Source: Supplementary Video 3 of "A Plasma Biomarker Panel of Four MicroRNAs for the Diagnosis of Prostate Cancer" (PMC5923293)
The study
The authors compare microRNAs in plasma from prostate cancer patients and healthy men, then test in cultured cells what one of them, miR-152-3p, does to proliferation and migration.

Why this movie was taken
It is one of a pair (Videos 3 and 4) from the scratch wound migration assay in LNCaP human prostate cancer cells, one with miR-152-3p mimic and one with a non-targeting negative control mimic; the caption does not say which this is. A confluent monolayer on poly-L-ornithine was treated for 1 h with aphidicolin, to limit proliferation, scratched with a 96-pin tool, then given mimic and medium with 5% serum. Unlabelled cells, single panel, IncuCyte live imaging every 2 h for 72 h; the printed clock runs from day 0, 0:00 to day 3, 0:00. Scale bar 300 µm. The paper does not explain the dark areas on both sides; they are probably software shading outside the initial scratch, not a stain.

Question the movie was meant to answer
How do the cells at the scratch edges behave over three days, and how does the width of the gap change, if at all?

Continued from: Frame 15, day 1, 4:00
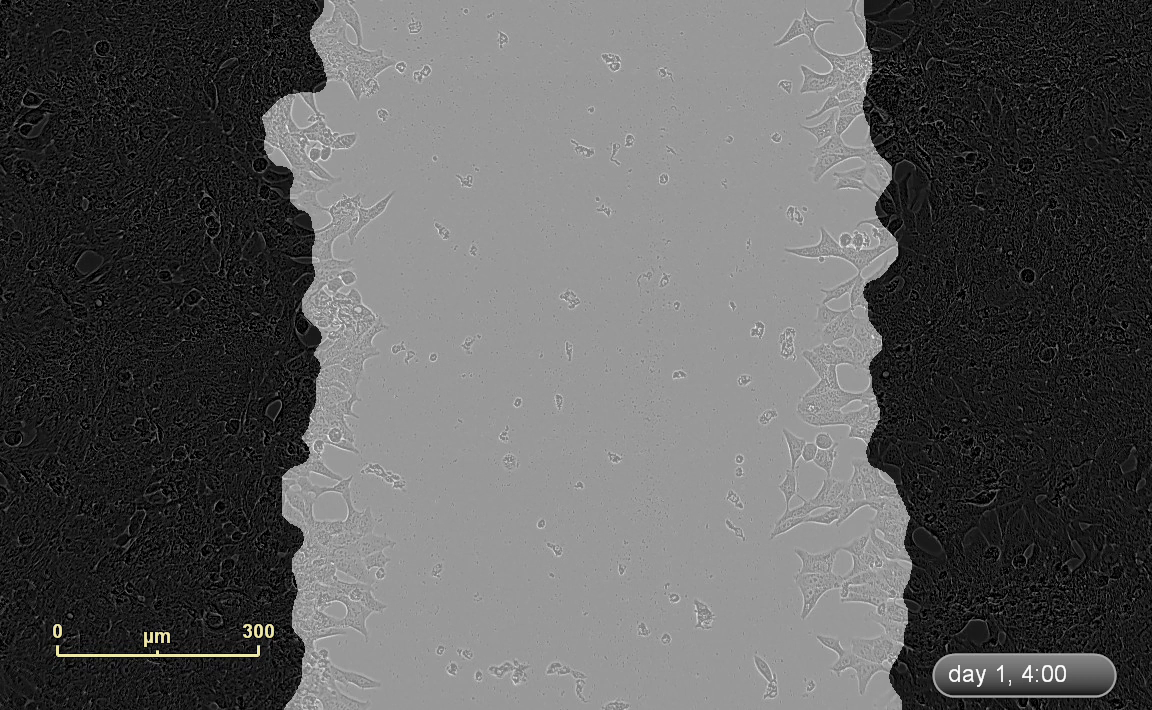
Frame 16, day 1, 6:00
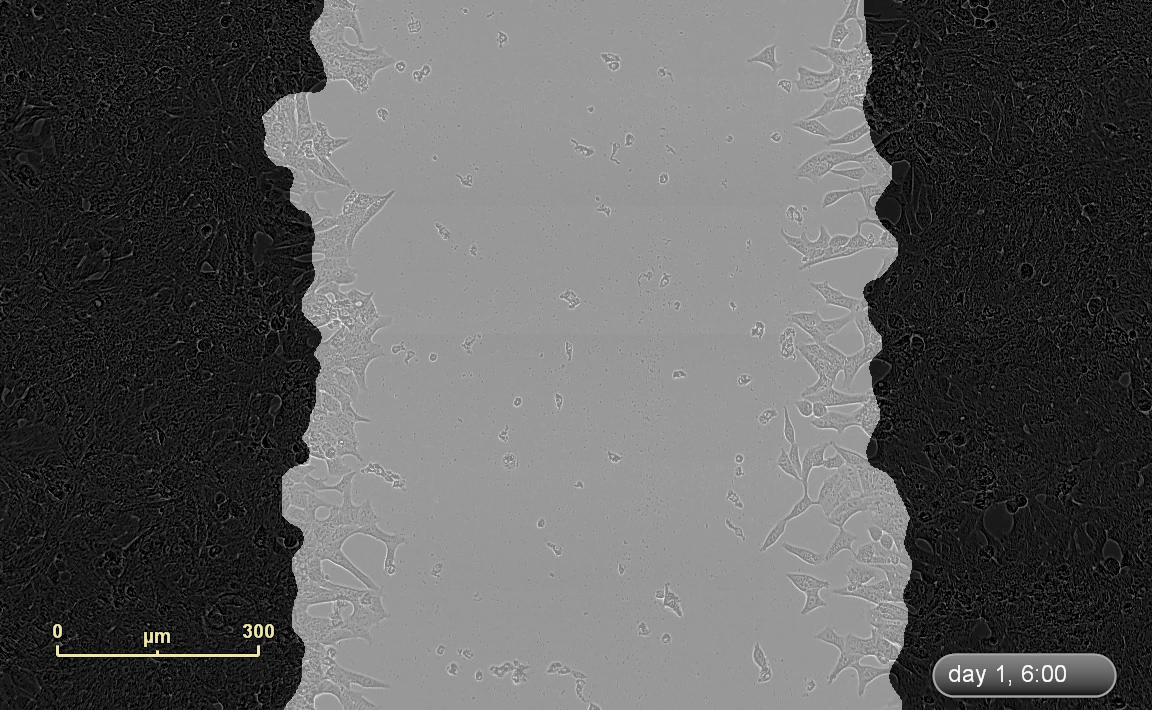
Single cells are now outrunning the sheet, while division keeps supplying cells to its edge. High on the far margin, a tapered leader has probably broken its rear link and moved about 40 µm into the gap as a free triangular cell. Near the bottom, the cell-and-clump aggregate shifts roughly another 50 µm inward while neighbouring clumps stay put, further support for active hauling. Cells without sheet contacts can therefore cover 20 µm/h or more, suggesting that attachment to neighbours, not motor capacity, limits the front.

The rounded pairs on the far margin's middle leader and in the group below it have given way to spread or spindle cells, again fitting division. A new pair now sits between them, where a flat leader had been. Around it, pocket-spanning cells have reshaped or separated into narrow strands, probably under contraction.

On the scale-bar margin, the once-free cell broadens against the sheet and a lower leader extends about 15 µm around a widening pocket. The main gap narrows only slightly, to perhaps 630-650 µm.

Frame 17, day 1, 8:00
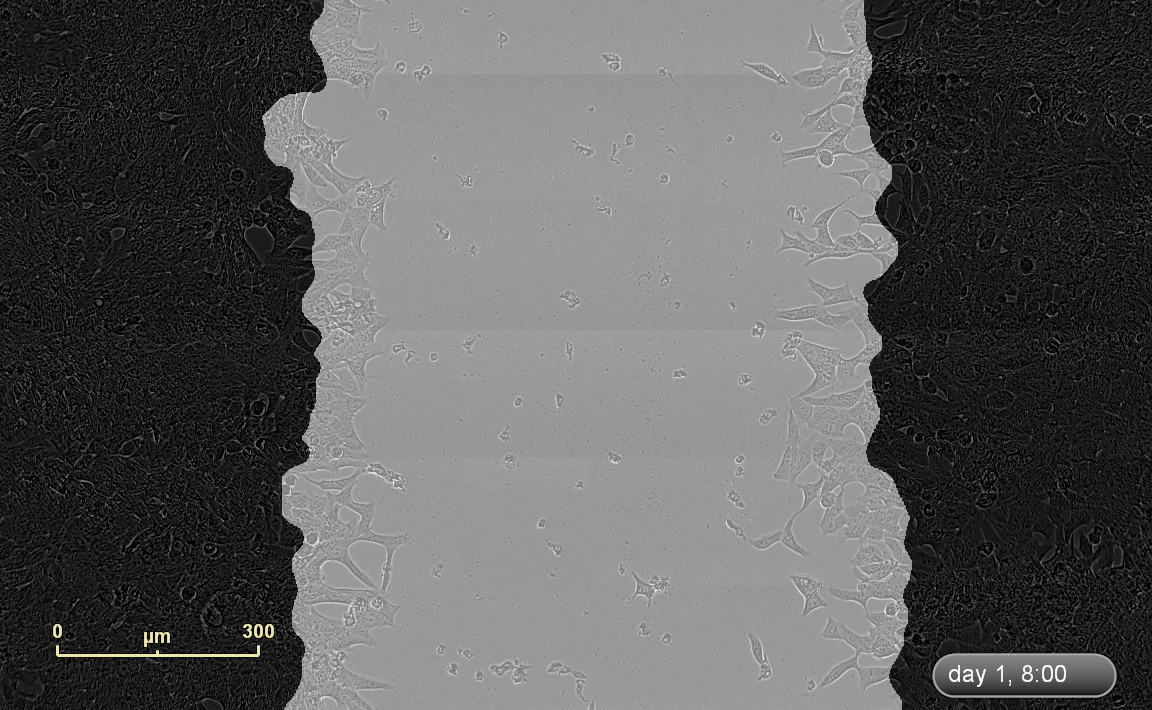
Cells on the far margin take most of the ground this interval, by extending individual tips and shedding side contacts. The middle leader narrows and reaches about 20 µm further, but loses its join to the cell below, so the pocket between them opens into the gap. A higher leader also gains about 20 µm while a round cell appears at its flank, perhaps entering mitosis. The rounded pair between these groups has been replaced by flat cells that fill in the front, again fitting division and respreading.

The free triangular cell above becomes a spindle, its tail reaching a clump beside the sheet. It shifts mostly along the margin, so a free cell moves quickly but not always inward. Near the bottom, a spread, multi-armed cell now sits clearly beside the travelling clump, stronger evidence that a living cell hauls it.

The scale-bar front mostly rearranges, with one leader's side arm lengthening around a pocket. The gap is perhaps 620-640 µm.

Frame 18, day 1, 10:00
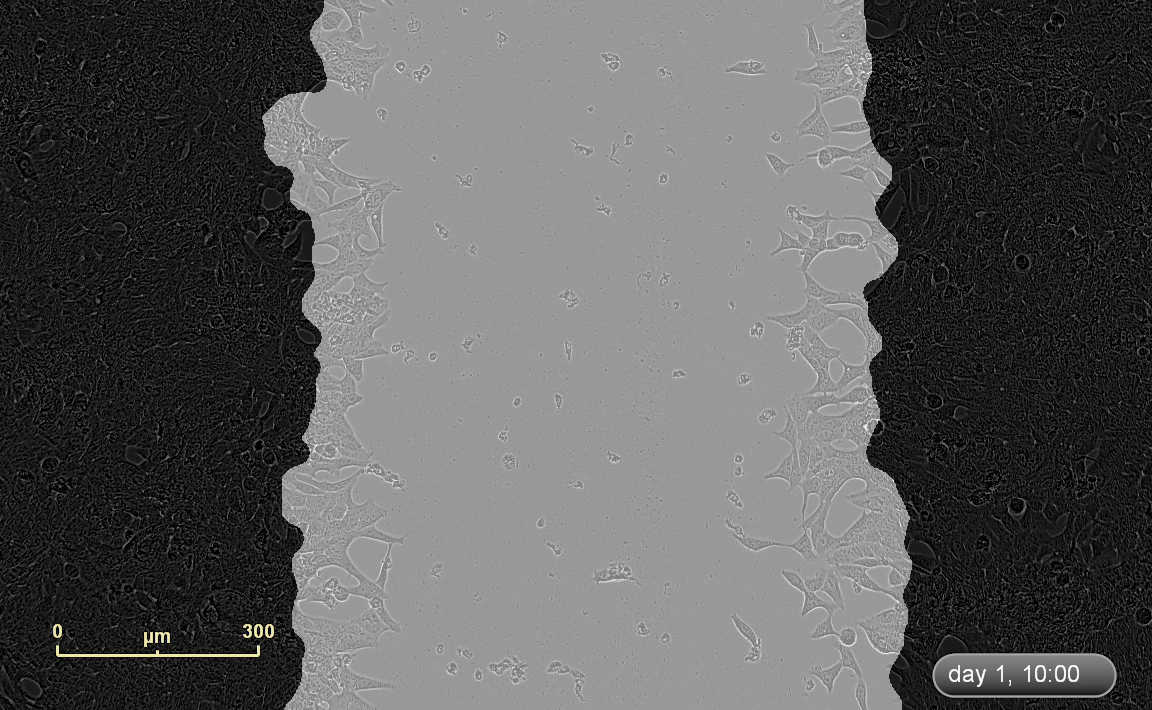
Cells on the far margin now re-knit contacts around bare substrate while single cells keep escaping. The middle leader rejoins the cell below, reclosing the pocket that had opened into the gap, and a stretched cell bridges it to the group above. Weak adhesions are thus being rebuilt within about 2 h as well as broken. Higher up, a triangular cell stands free just ahead of the leader with the round flank cell, probably a leader that slipped loose or a daughter; the round cell remains. In the group between, a flat cell has become a compact row of thick bodies, possibly dividing.

The free spindle near the top has gone about 30 µm inward and taken the sheet-side clump with it: the clump's old site is bare and granular material now rides on the cell. It thus behaves like the lower hauling cell, which stretches out with its own clump and gains about 50 µm, nearing mid-gap. Loose material evidently sticks to crawling cells without stopping them. Another cell reaches a stationary clump while keeping a long tail to the sheet.

The scale-bar front barely advances; a side arm seems to have lost its link to the leader. The gap is perhaps 610-630 µm.

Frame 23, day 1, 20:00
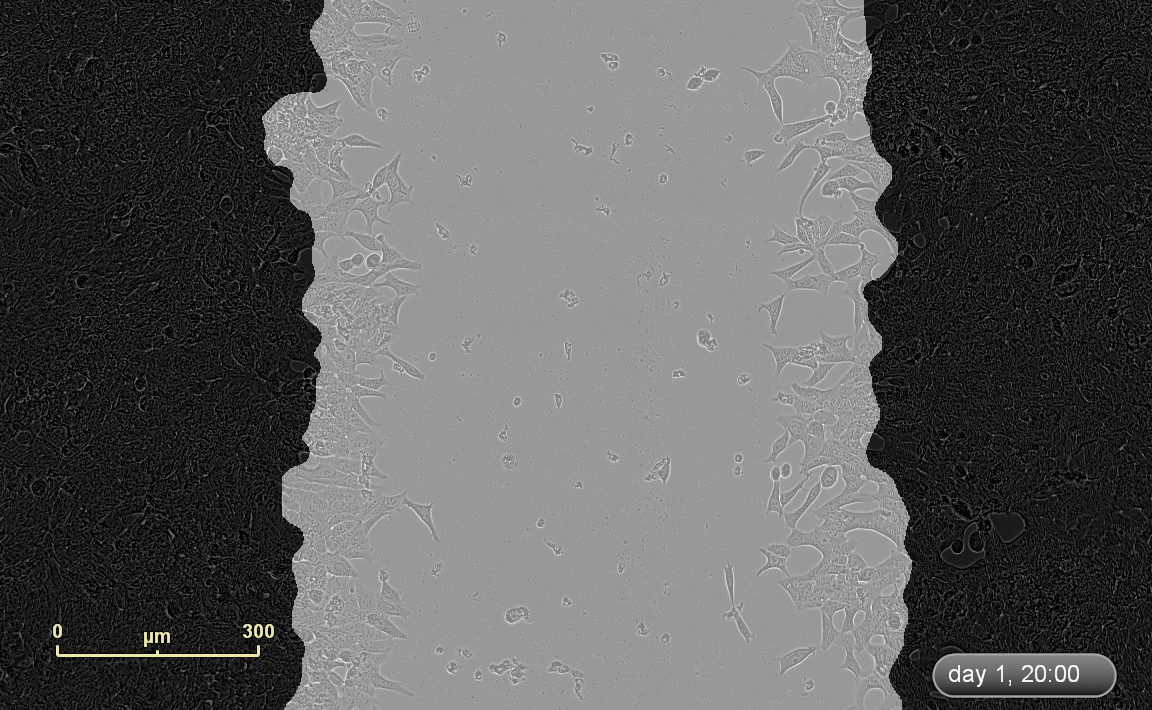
LNCaP cells now divide out in the gap as well as at the margins, so detached cells can seed it. High up, the free spindle, still carrying its clump, crawls about 75 µm, then is replaced by two touching round cells. The tethered cell that reached a stationary clump breaks free and becomes a doublet by 14:00; one probable daughter then picks up another clump and moves about 90-100 µm further in. The clump-trailing spindle near the bottom rounds into a doublet at 16:00, and by 18:00 two spindles share a thin bridge, as expected of daughters before abscission. Mitosis requires rounding, so it probably interrupts crawling only briefly.

The hauling cell crosses mid-gap, gaining roughly 150 µm before rounding with its clump: division or weakened adhesion. A further clump has left the far margin, probably carried by a former leader that had just touched it.

Midway along the far margin, a group separates as an island by 14:00, then relinks, again showing reversible adhesion. The scale-bar margin now fills pockets and pushes leaders roughly 30-50 µm out; the far front mostly gains near its top. The main gap is perhaps 560-590 µm. At 44 h a mimic effect is plausible, but this movie alone cannot show one.

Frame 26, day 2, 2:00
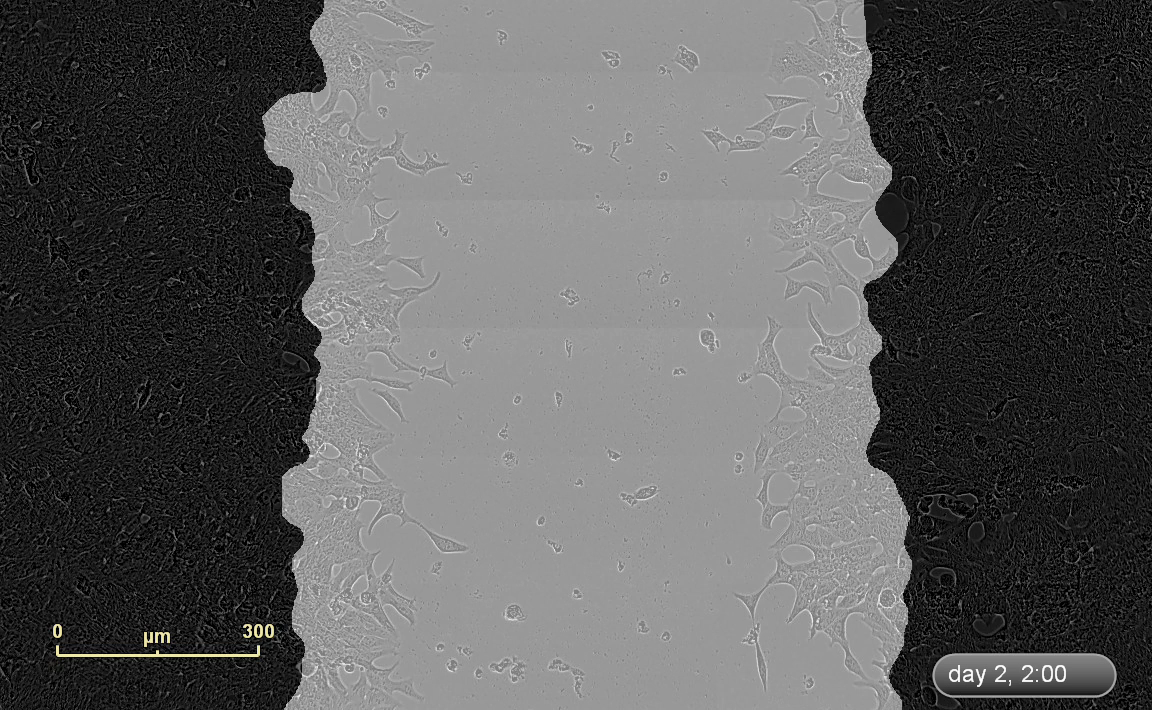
Both daughters of a dividing gap cell resume migrating within about 2 h, but not all inward. The high-up doublet becomes elongated cells by 22:00, at least one linked back to a sheet leader. By 2:00 one spread cell remains far out while a loose, spiky group lies nearer the far margin, so released cells mix with the front. The two free spindles near the bottom now lie slightly closer to the sheet, one almost touching its outgrown edge.

The hauling cell spreads at 22:00, then rounds again in place, with no lasting doublet. That favours unstable adhesion over the completed division I considered, though mitotic delay or damage remains possible. The other gap cell still crawls, roughly 50 µm.

Scale-bar leaders extend about 40-50 µm, one tethered thinly. The far margin mainly consolidates: rounded pairs yield to spread cells and lower pockets fill, while an upper leader retracts and another pocket widens behind the edge. The main gap is perhaps 530-560 µm.

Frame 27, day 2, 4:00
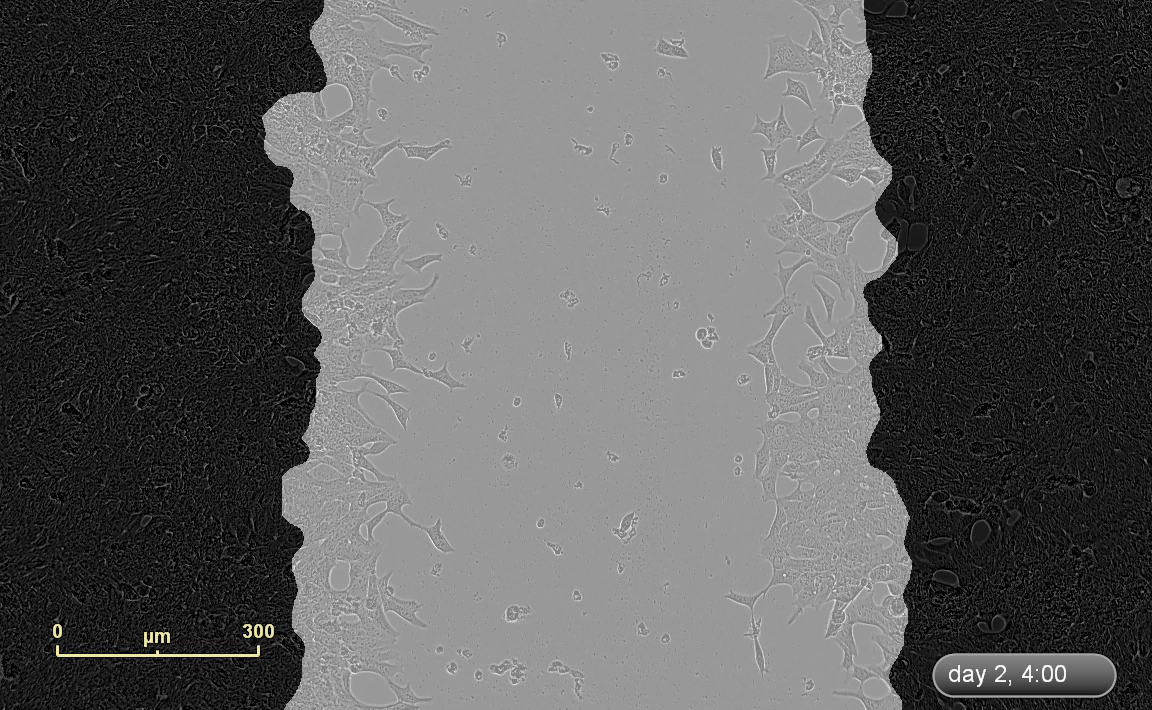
The far front gains ground this interval mainly by bridging, not by filling in behind. Midway along it, the long upward arm and the cells above now meet through an intervening cell. This chain encloses a formerly open bay, leaving bare substrate and a lone spindle cell behind it, so contacts form at the leading line before followers occupy the space.

Higher up, the loose group scatters: one narrowed cell stays out alone while its neighbours appear closer to the sheet. Without firm contacts or open space on only one side, released cells probably have little inward bias. The clump-bearing cell in mid-gap agrees, shifting about 50 µm mostly parallel to the wound.

Another clump-bearing cell, round since about day 1, 20:00, now shows two or three touching round bodies. Ordinary mitotic rounding would not last some 6-8 h, so fragmentation of a dying cell is at least as likely as a delayed division. Fresh rounded bodies also appear in the upper far sheet.

On the scale-bar margin, the thinly tethered leader retracts roughly 20 µm while another gains about 15 µm, and bare pockets open behind the edge. The gap is perhaps 520-550 µm, little changed.

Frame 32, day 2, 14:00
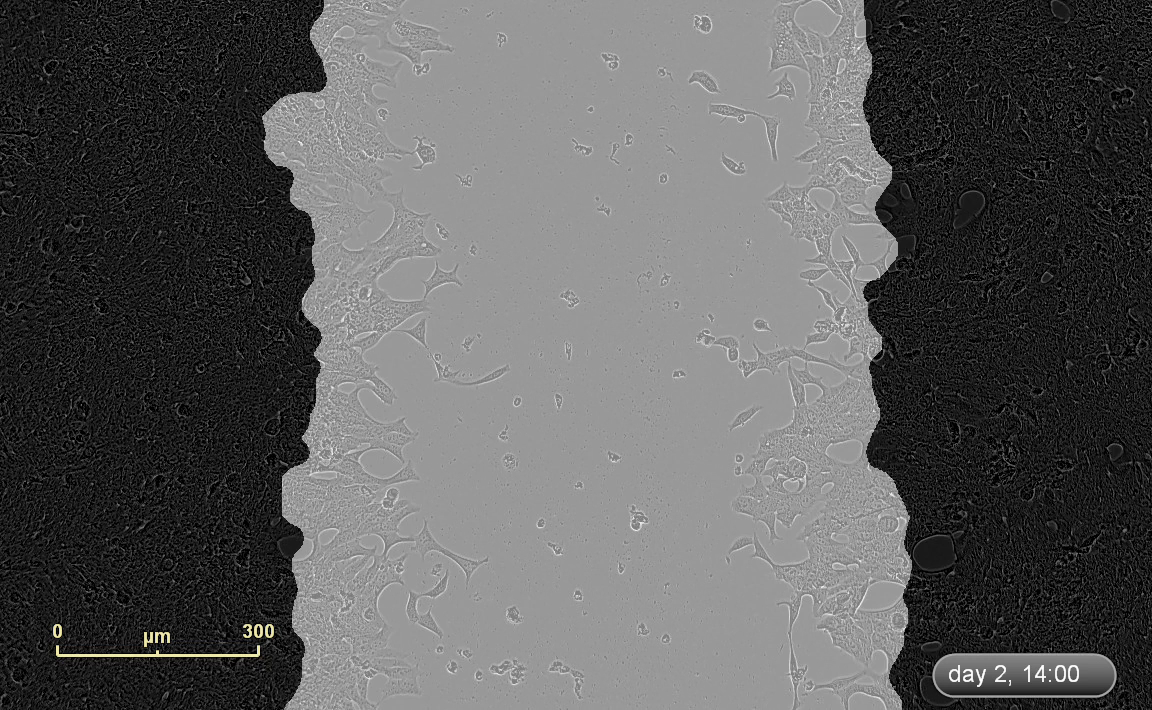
Contacts built along the far margin prove temporary: the mid-edge bridge has come apart by 6:00, within 2 h of forming, so the gain I credited to it at 4:00 did not last. The upper cells pull back and leave an open notch, while those below form a lateral arm reaching a stationary clump in the gap. That clump is the cell that broke into round bodies at 4:00; they have turned ragged without any spreading out, which favours death over division. Tension probably outweighed weak adhesions in the bridge. Near the bottom, the spindles move back against the sheet.

The mid-gap clump-bearing cell stays rounded nearly in place from about 6:00 onward, too long for ordinary mitosis; lost adhesion, damage or mitotic arrest is likelier. Higher up, a lone cell rounds, then several spread cells occupy its surroundings, probably daughters joined by a sheet cell.

On the scale-bar margin, leaders reach roughly 55-70 µm further. One extends, retracts, briefly detaches, then regains a thin tether; a higher cell breaks free but drifts back to the edge. Followers fill several pockets. The uneven gap is perhaps 490-520 µm.

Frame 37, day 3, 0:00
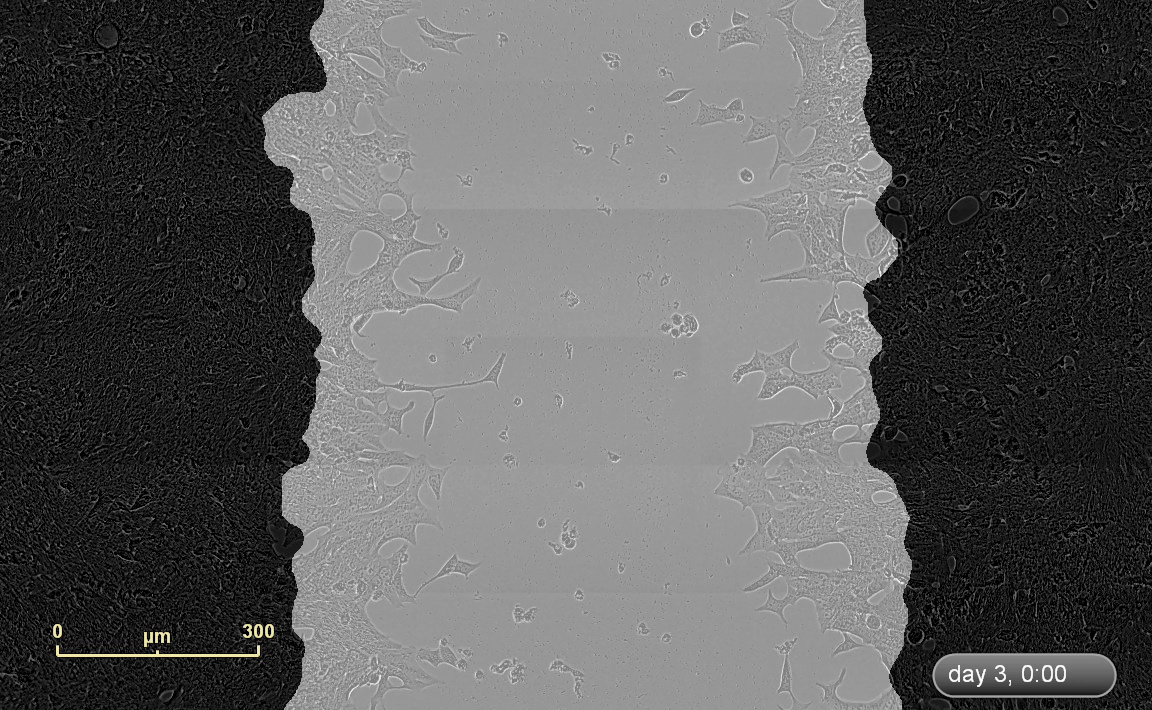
After three days, LNCaP cells have narrowed the wound but not closed it: roughly 470-500 µm of the original 850 µm remains. Net advance is now slow, about 1 µm/h per side, and most of it again comes from individual tips. Upper far-margin leaders extend about 55 µm and a scale-bar leader about 70 µm. The longest scale-bar tip stalls while its tether stretches to roughly 180 µm, anchored at the front but not pulling followers with it.

Contacts stay temporary. On both margins, cells enclose a large pocket by 18:01 to 20:00, then reopen it to the gap. The rounded far-margin clump loses its link to the lateral arm and shifts about 50 µm inward. Lower on that margin, rounded cells give way to a dense spread sheet, probably after division.

The mid-gap rounded cell moves again after 16:00, shifting roughly 110 µm by 20:00 and joining another clump, so it was not permanently stalled, though loose drift is possible. Another cell stays round for 6 h, suggesting weak adhesion or arrest. With the treatment unidentified, slow closure cannot be attributed to miR-152-3p.

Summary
LNCaP cells close this wound slowly, as a loosely joined population whose single cells pull forward, break contacts and rebuild them. By day 0, 10:00 spiky edge cells had crossed the scratch line, probably by actin-driven protrusion on the coated substrate, and one already stood free; it returned to the sheet by about 20:00. From 14:00, rounded pairs at the margins were repeatedly replaced by spread cells, best explained by division despite the brief aphidicolin treatment; LNCaP cells double in about 36 h (PMC4223027). From about 20:00, more cells stretched away or detached, and several soon reattached. By day 1, 20:00 probable divisions also occurred among detached cells in the gap. Bridges on the far margin formed and failed within hours on day 2, so much local gain was lost again. By day 3, 0:00 both margins had become broader and mostly denser, with long tethered leaders and isolated cells ahead. Weak cohesion probably explains the ragged advance, but adhesion proteins were not imaged.

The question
The edge cells migrate individually or in small, temporary groups, and the gap narrows without closing. Its main width falls from about 850 µm at day 0, 0:00 to 700 µm at 18:01, 640-660 µm at day 1, 4:00, 560-590 µm at day 1, 20:00 and 470-500 µm at day 3, 0:00, roughly 40-45% narrowing. The average is 2-3 µm/h per side, but closure slows to about 1 µm/h on the third day, when the far margin nearly stalls. Slow closure may partly reflect the coating: in other LNCaP wounds, poly-L-ornithine improved attachment but cut closure by about a third (PMC4223027). The movie only partly separates migration from division, since both feed the front. In the companion field (Video 4) the gap narrows by about two thirds, to roughly 300 µm, so the two conditions differ. Which one received miR-152-3p is not stated, each is a single field, and the companion starts with a large cell clump in its gap, so the effect of the mimic cannot be read from them.

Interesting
First, leaders keep tethers while followers lag, notably the scale-bar leader at day 3, 0:00. Cohesion may fail before traction does, or tail retraction may be slow. The pattern is clear, the cause uncertain. Imaging E-cadherin, paxillin and myosin, with E-cadherin perturbation, would help test this.

Second, the shaded sheet has many bare pockets at day 0, 0:00 but few by day 1, 20:00. Cells behind the wound probably spread and divide into local space, which could reduce their contribution to closure. I am fairly confident of the filling, less of its cause; shading hides detail. Nuclear labelling, EdU and sustained cycle arrest would separate spreading from division.

Third, at least five cells pick up and carry clumps, from about 8 h on day 0 onward, while untouched clumps stay put. Some still crawl 20 µm/h or more and even divide with their load; others later round up for hours, and one probably dies. The cargo could be debris or dying cells. Active hauling is likely, the cargo unknown; membrane and viability dyes with faster imaging would identify it and show whether the load impairs adhesion.

